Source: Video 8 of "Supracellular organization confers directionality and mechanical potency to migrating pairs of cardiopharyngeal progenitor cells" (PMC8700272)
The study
The authors combine computer simulations (Cellular Potts Model) with confocal imaging of embryos of the tunicate Ciona robusta to study how trunk ventral cells (TVCs), which normally migrate as a pair on each side, organise and move. Their sister cells, the anterior tail muscles (ATMs), normally do not migrate.

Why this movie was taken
Constitutively active Ras (Mesp>Ras-ca) is expressed in the B7.5 lineage, which gives rise to TVCs and ATMs, to push ATMs towards TVC fate and so change the number of potential migrating cells. Green: membranes of B7.5 lineage cells (Mesp>hCD4::GFP). Magenta: epidermal cell membranes (hCD4::mCherry), used to orient the embryo. Single panel, live confocal z-stacks shown as a 3D view. The methods give one stack every 3.5 min for live imaging; the printed clock runs from 0:00:00 to about 2:30:47. Scale bar appears to read 15 µm. The anterior direction is not labelled.

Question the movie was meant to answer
When Ras is activated throughout this lineage, how many cells move, and how are they arranged relative to one another and to the direction of movement?

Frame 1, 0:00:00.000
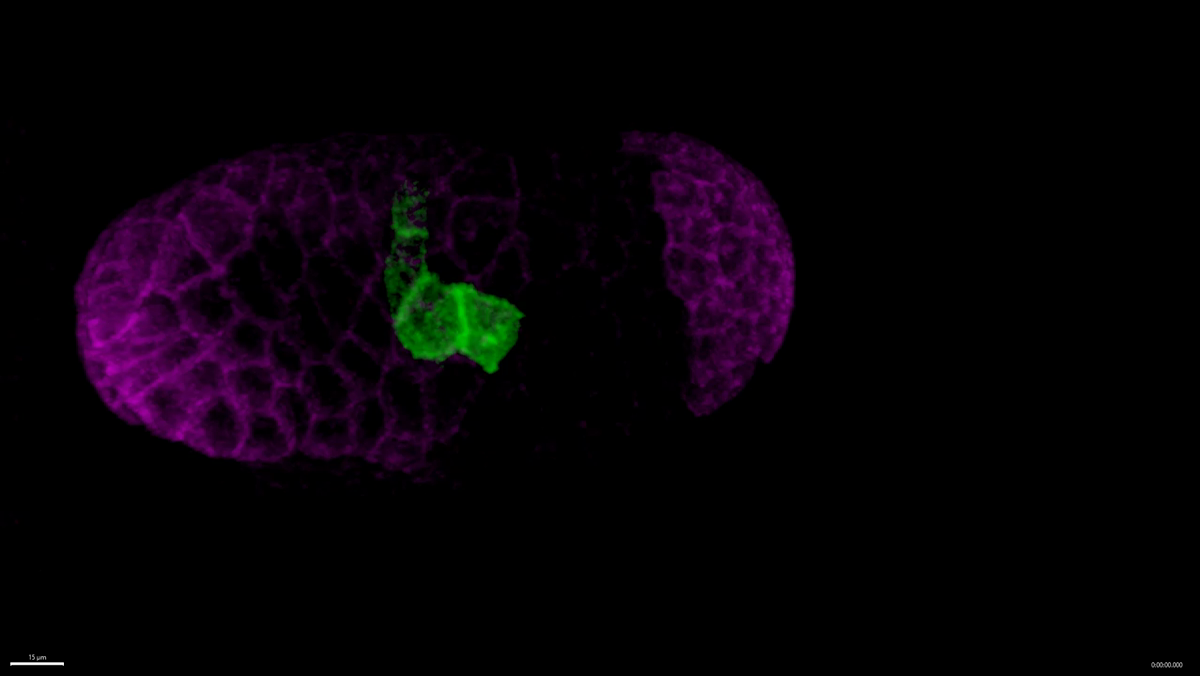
The lineage being filmed is the B7.5 descendants of a *Ciona* embryo, the cells that found its heart and pharyngeal muscle. From other work, each side normally has four: two small TVCs and two larger ATM sisters. FGF signalling through Ras and MAPK stays active in the TVCs and turns on their migratory programme, including FoxF; the pair then crawls anteriorly between epidermis and endoderm as a polarised leader and trailer, while the ATMs stay and become tail muscle. Here Mesp-driven Ras-ca bypasses that asymmetry, so all four sisters could adopt TVC fate. The experiment asks whether the extra cells also move, and whether they keep an ordered arrangement.

At the start the lineage cells are still one connected group. Two large, strongly labelled cells meet along a straight, hCD4::GFP-rich interface, where their two membranes lie together. A narrower, patchier arm joins one of them at a steep angle, and a bright band across it suggests at least two more cells, probably deeper or expressing less reporter. The outermost bright cell has angular corners on its free side, possibly early protrusions, but one frame cannot show migration. Fate and leader identity also remain open, because anterior is unmarked and membrane label does not report Ras activity.

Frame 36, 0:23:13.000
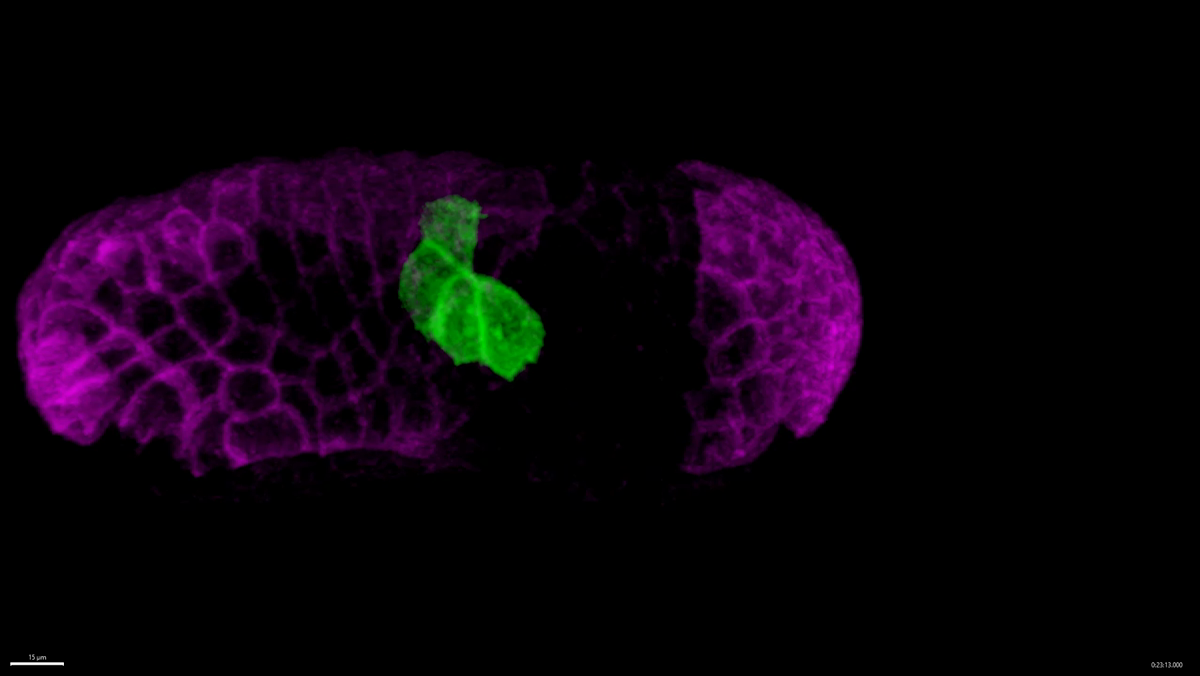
The four sister cells are drawing together into a compact cluster rather than moving off. The narrow arm has shortened and broadened, and hCD4::GFP now outlines about four cells: one at the arm's end, two in the middle and the large outer cell. Their interfaces converge near the inner bend, so cells that sat nearly in file now share more contacts. This supports the earlier guess of two extra cells. Cadherin adhesion and cortical tension could drive such packing, though crowding by surrounding tissue could also do it.

The cluster shifts only a few micrometres while the embryo lengthens by roughly a sixth at both ends, so this is not yet convincing migration. The outer cell's free edge is being remodelled: its early corners blunt within about 15 minutes, then small teeth and a ventral point appear by 0:19 to 0:23. Short-lived protrusions therefore remain plausible, without evidence that they pull. GFP brightens and fills in, most obviously in the arm, probably as reporter accumulates; that says nothing direct about Ras. Some epidermal cells round up, and a rounded pair suggests division.

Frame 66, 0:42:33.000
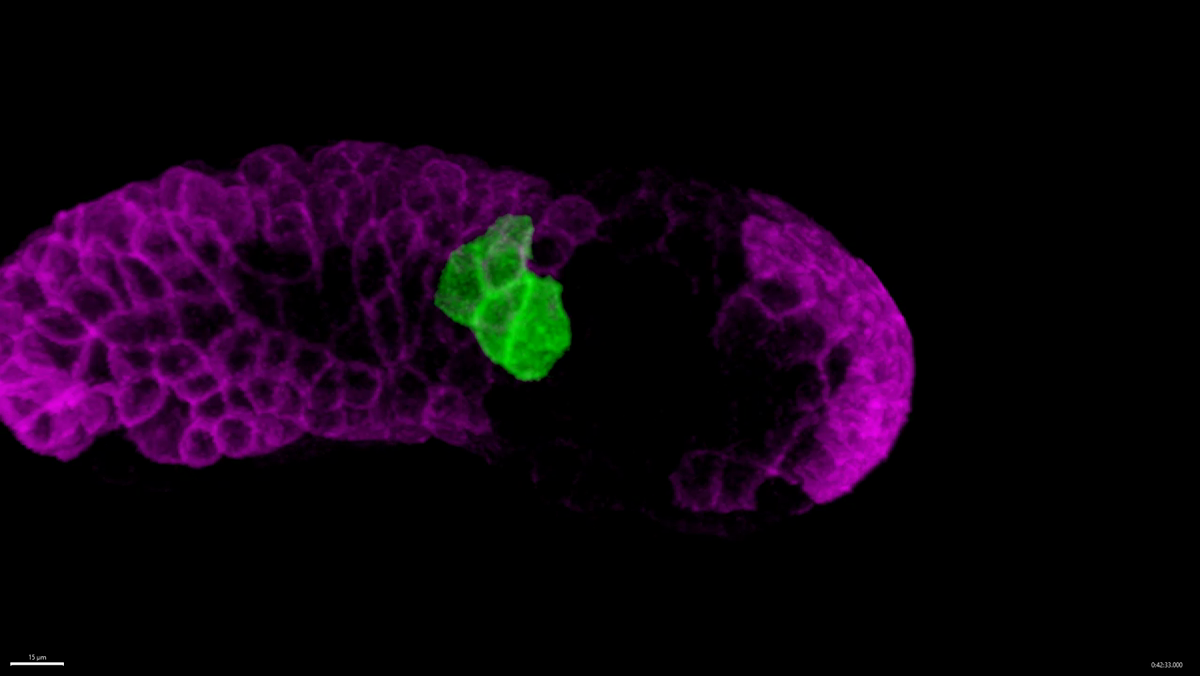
The cluster is rearranging across the body axis. The former arm's tip swings about 17 µm toward the broader end of the embryo, steadily across the interval, while the large outer cell moves only about 8 µm the same way. The arm cell therefore closes part of its lag, from about 18 to 11 µm behind the outer cell's front, and the group looks more side by side than in file. That fits several sisters being motile, but being carried or squeezed by surrounding tissue could also do it.

Net migration is still unproven: the broad pole moves about 15 µm, so the outer cell is not gaining on it. A waist now separates that broad part, probably the trunk and so anterior, from a long, bending part that is probably the tail. If so, the outer cell faces forward, but that does not make it a leader.

I still count about four lineage cells; some small outlines over the cluster may be overlying epidermal membranes. The tail epidermis now has more small, rounded cells, probably from division.

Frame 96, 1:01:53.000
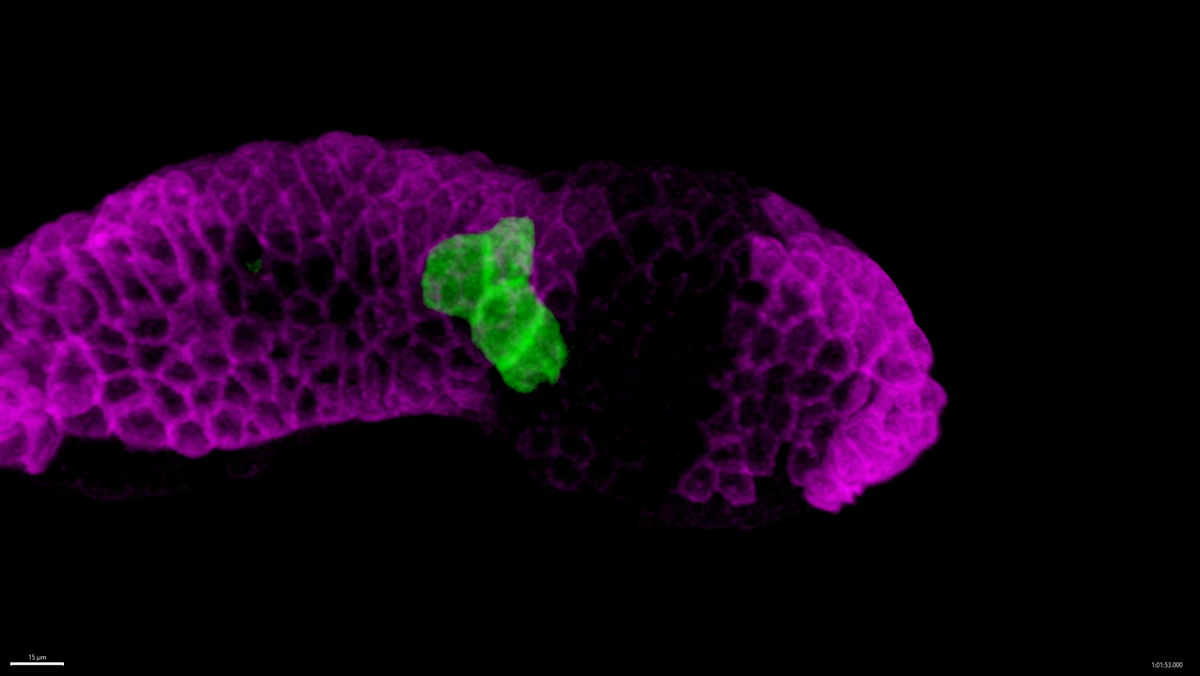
The four lineage cells hold together and spread along their own file rather than advance into the presumed trunk. The arm cell's swing has stopped. Its tip stays level while the pole moves roughly 9 µm further, so the side-by-side trend I noted has not continued. The outer and middle cells now form an oblique file, with two cells abreast behind them, one of which extends about 4 µm tailward. The outer cell pushes about 3 µm across the axis, late in the interval, and its free edge turns knobbly, which could mean new protrusions but is not proof of crawling.

The hCD4::GFP-rich interfaces remain continuous, so adhesion probably holds the sisters together whether they are pulling or are being stretched by the elongating embryo. Ras-driven recruitment of all four is still undemonstrated.

Meanwhile trunk epidermal cells become smaller and more numerous, consistent with a round of division, although rising reporter also makes more outlines visible.

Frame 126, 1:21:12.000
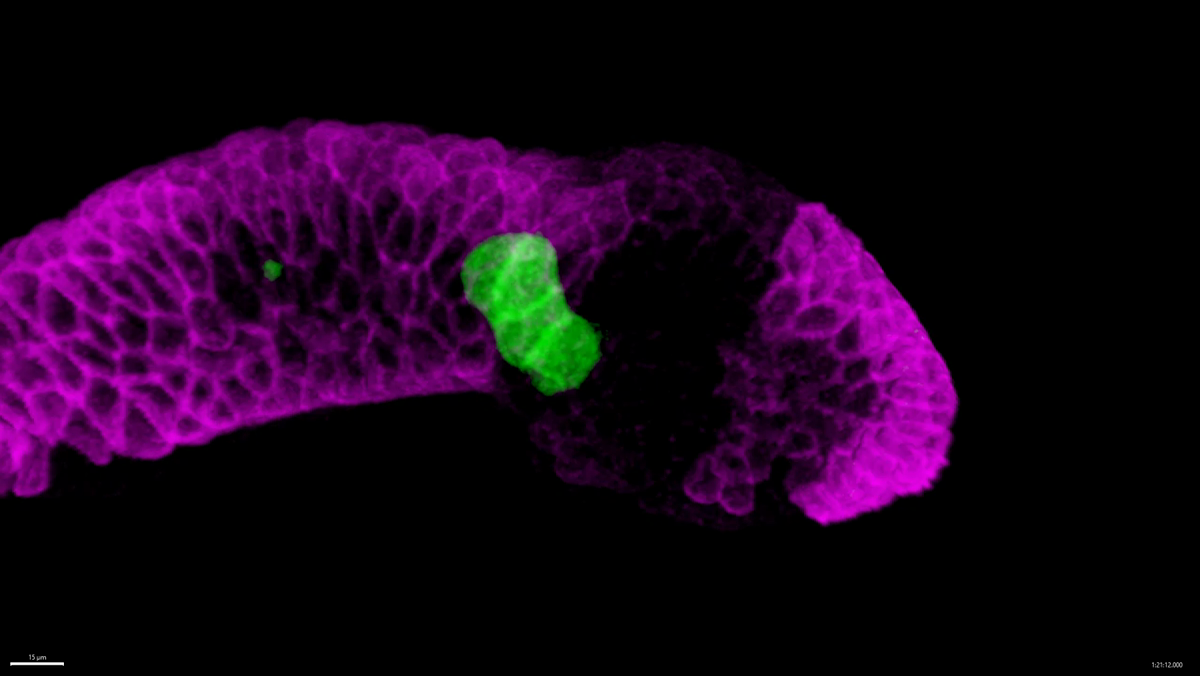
The four-cell group now moves forward as a connected unit, the first convincing sign in this movie of movement relative to the presumed trunk. The outer cell's front advances about 9 µm, while the trunk pole moves only about 3 µm and nearby ventral epidermal cells barely shift. Measured against trunk skin, the whole group gains about 6 µm. The rear edge travels about 11 µm, mostly before the last few minutes, so the tailward extension I noted is reversed.

The outer cell protrudes while it leads. A pointed ventral extension is present at about 1:13 and gone one time point later, when thin curled filaments appear on its forward face (about 1:17 to 1:21). In normal TVCs the leader extends dynamic protrusions and the trailer ends in a tapered, retracting rear (PMC6320373), so this activity fits leader-like crawling, although a membrane marker cannot show traction. The two rear cells tuck in behind the middle cell, leaving an oblique column with rounded ends, as sisters pulled through adhesive contacts would. Tissue flow probably contributes too: epidermis at the tail–trunk junction moves forward about 5 µm, and a faint reporter-positive body in the tail drifts about 4 µm the same way.

All four cells are carried along, but whether the three behind the outer cell crawl actively is unresolved. Tail epidermal cells become narrower along the axis and longer across it, suggesting intercalation or compression as the tail bends.

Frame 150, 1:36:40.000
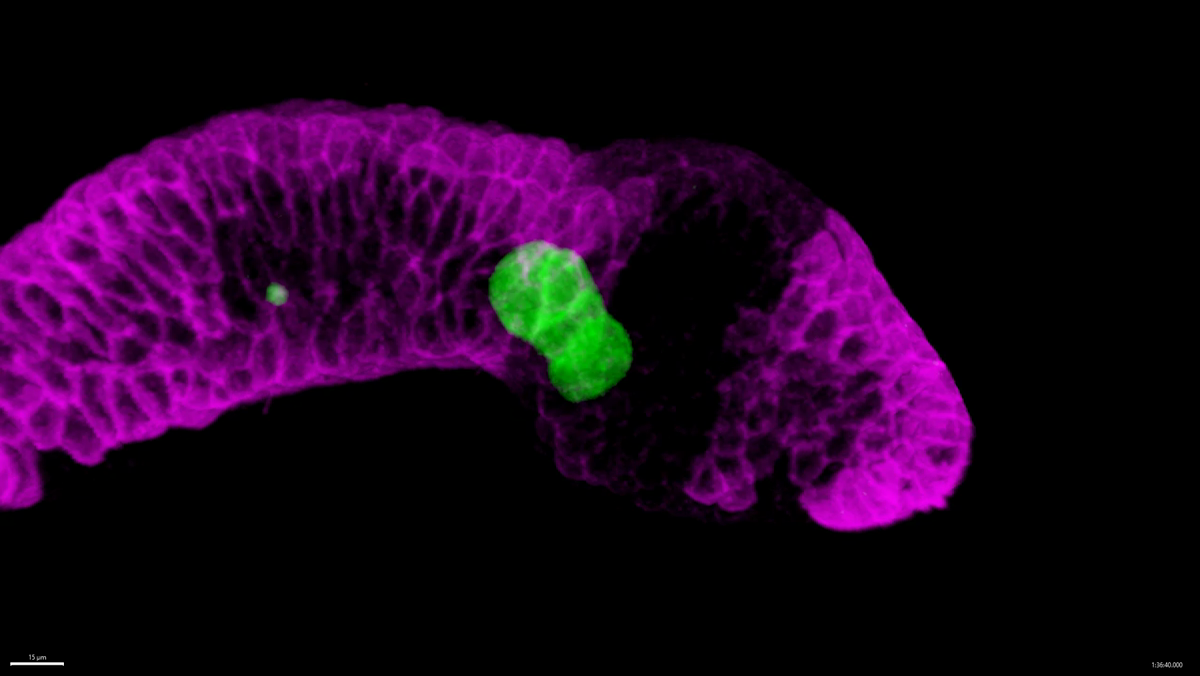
The four-cell group keeps moving into the presumed trunk as one coherent file. The outer cell's front gains about 9 µm at a steady pace, while the rounded ventral epidermal cells ahead stay put; the trunk tip is now reaching the edge of the imaged volume, so the skin is the better reference. Against it, the group gains about 8 µm. The rear edge hardly moves at first, then catches up by about 8 µm, mostly in the second half. That stretch-then-retract order fits leading-edge traction followed by rear contraction, with tension passed through the continuous sister contacts.

It does not prove that all four crawl. The strongly labelled epidermis at the tail–trunk junction also shifts forward, by about 5 µm, so local tissue movement could help pull the rear in. The reporter-positive body in the tail now moves mainly across the axis, toward the ventral side, making a general forward flow of the tail less likely.

The outer cell remains single at the front, with the middle cell next and two cells abreast behind. Small points persist on the outer cell's leading face until about 1:30, then its outline smooths. A sharper notch and rounder outlines suggest greater cortical tension.

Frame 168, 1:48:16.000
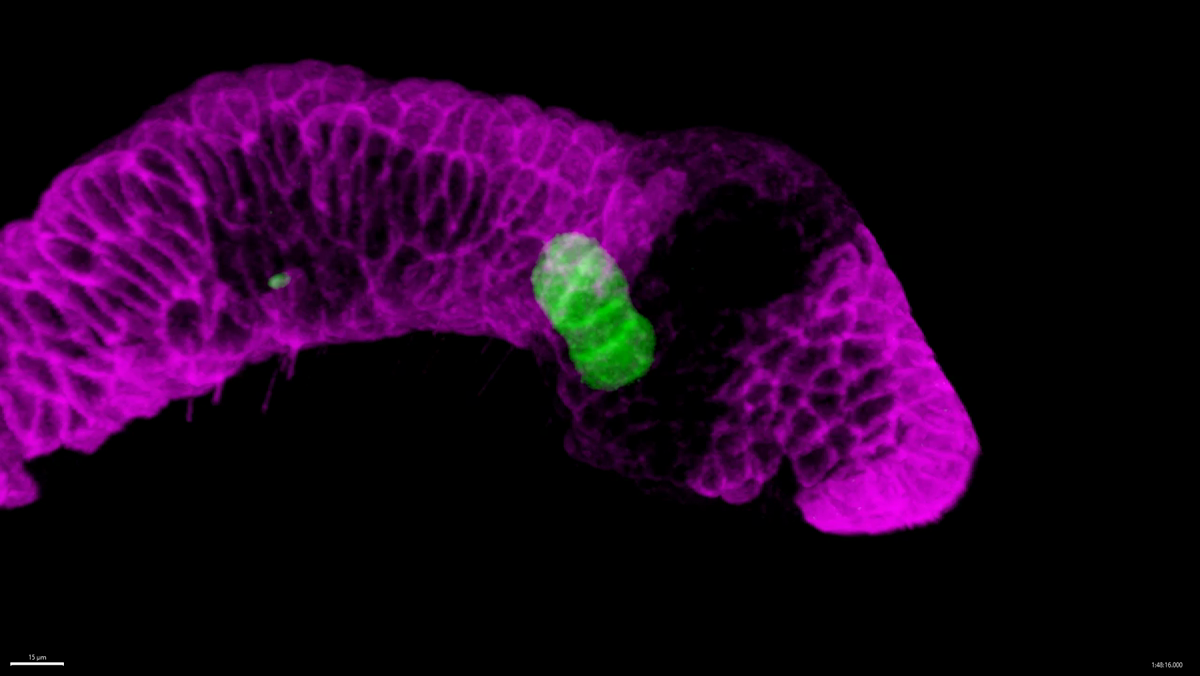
The four-cell group advances further into the presumed trunk, and its rear now moves faster than its front. In view the rear travels about 12 µm at a steady pace and the outer cell's front about 6 µm with a slow start; measured against trunk skin the gains are about 8 and 4 µm. The group therefore shortens along the trunk axis by roughly 4 µm. It keeps its oblique arrangement, at about 40° to that axis, with the outer cell at the front: the trunk has begun to tip ventrally, which accounts for most of the turn that the group seems to make.

Rear contraction and adhesive pulling could produce this. Epidermis at the tail–trunk junction moves forward about 8 µm, so tissue carriage could supply much of the rear's gain, but not all of it. The front's advance over trunk skin remains the better evidence for crawling. The small reporter-positive body farther back makes almost no forward progress, so the tissue movement is local.

The rear cells pack into a narrower lobe, with all sisters still attached. The tail arches about 10 µm dorsally, leaving thin threads on its ventral epidermis, probably retraction fibres.

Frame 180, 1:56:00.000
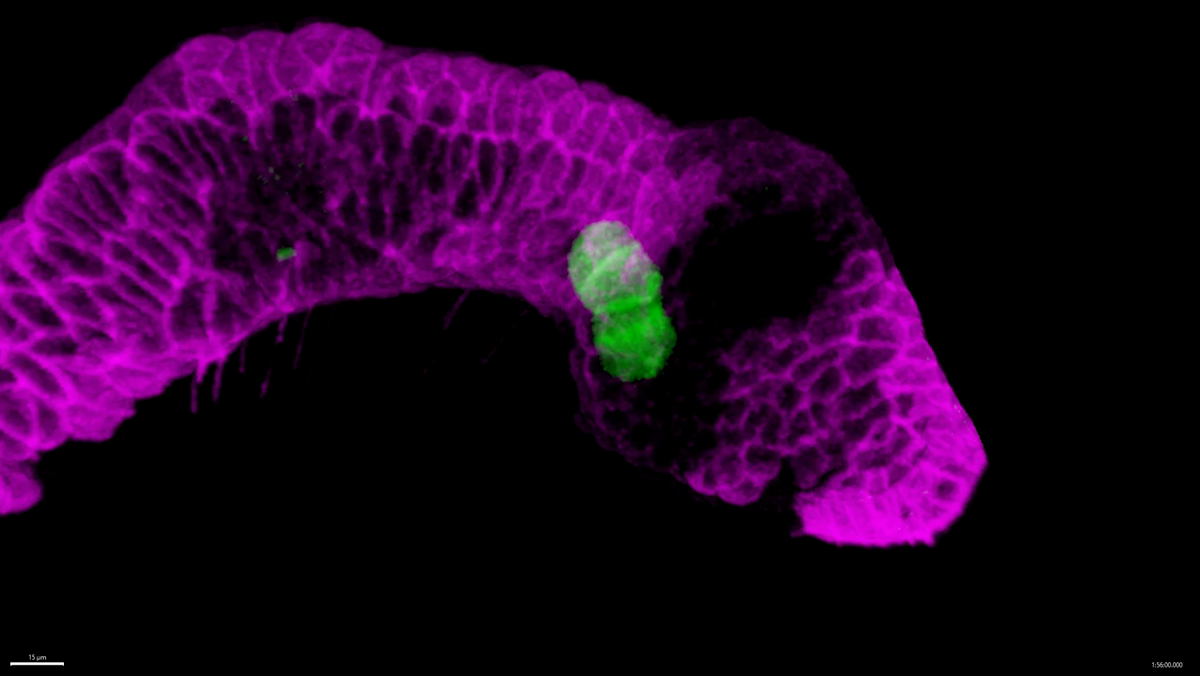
The four-cell group closes up from behind while its front becomes shared by two cells. In view the rear lobe gains about 10 µm steadily and the forward margin about 6 µm, mostly in the second half; against trunk skin these are about 6 and 3 µm. The middle cell bulges forward beside the outer cell, so these two now lie almost level, with the dorsal rear cell about 12 µm behind along the trunk axis. If all four carry Ras-driven motility, several could compete for the front, but shortening of the file would look the same.

The group's long axis steepens only from about 41° to 47° to the trunk axis, so it is still oblique; the trunk's ventral tipping adds to the turn seen here. The outer cell's ventral end rises about 2 µm, and ventral trunk skin rises about 4 µm with it, so this need not be a retraction. Passive carriage is hard to exclude at the rear, because epidermis at the tail–trunk junction moves forward about 10 µm, as much as the rear lobe, whereas ventral trunk skin advances under 2 µm. The tail arches about 12 µm dorsally, carrying the small reporter-positive body with it. A deepening notch separates two rounded lobes, yet the sisters stay attached, so adhesion still outweighs whatever tension rounds them.

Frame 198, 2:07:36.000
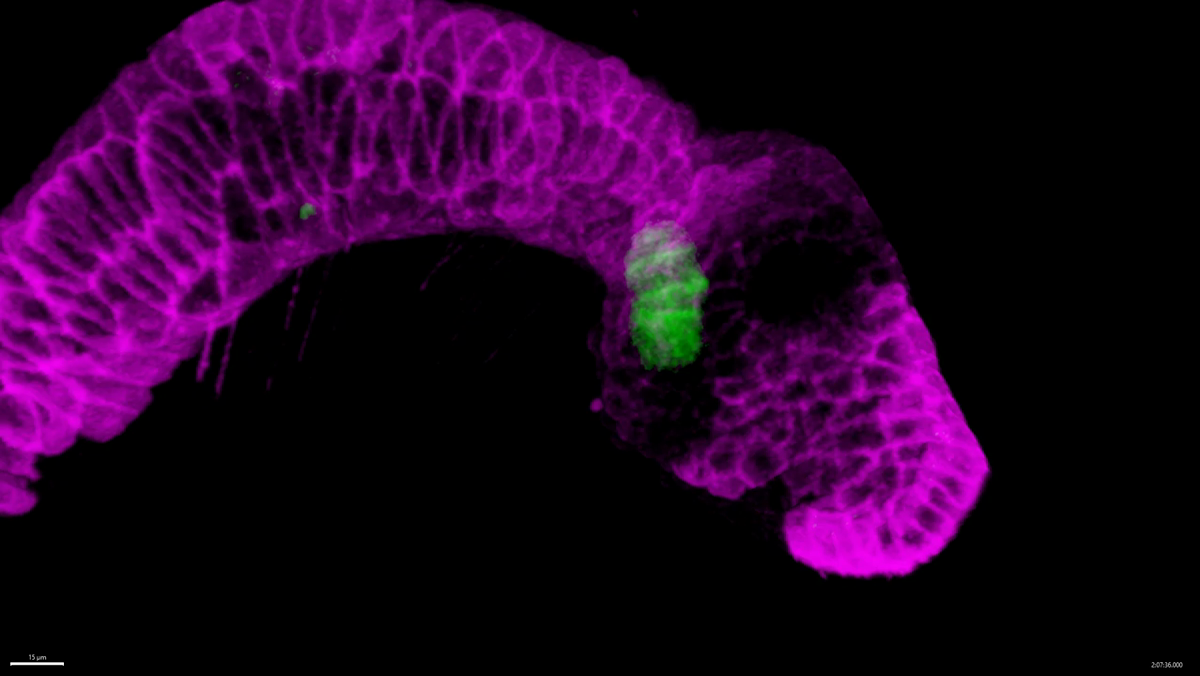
The four cells pack into a compact, steep row that still advances with its ventral end in front. The hCD4::GFP-rich interfaces form a stack of roughly parallel bands, and the deep notch between the two lobes has largely smoothed out, so its deepening was transient rather than the start of separation. The rear pair probably shifted from abreast to one above the other, although rotation in depth could give the same view. The group's outline also shrinks by almost a fifth, from packing, from turning edge-on, or partly because the reporter signal dims.

In view the rear margin gains about 16 µm and the front about 9 µm, both steadily, and the row looks broadside. The trunk, however, tips ventrally by nearly 10° here. Against the trunk's own axis the row lies at about 50°, the outer and middle cells share the front, and the dorsal rear cell trails by roughly 11 µm. The rear gains about 9 µm and the front 4–5 µm over trunk skin. Junction epidermis moves forward about 14 µm, nearly matching the rear, so carriage could explain much of the rear's gain, while ventral trunk skin does not advance at all. Ras-driven crawling by each cell remains unproven.

The tail keeps arching dorsally, and more epidermal outlines appear ahead of the group, from spreading or accumulating reporter.

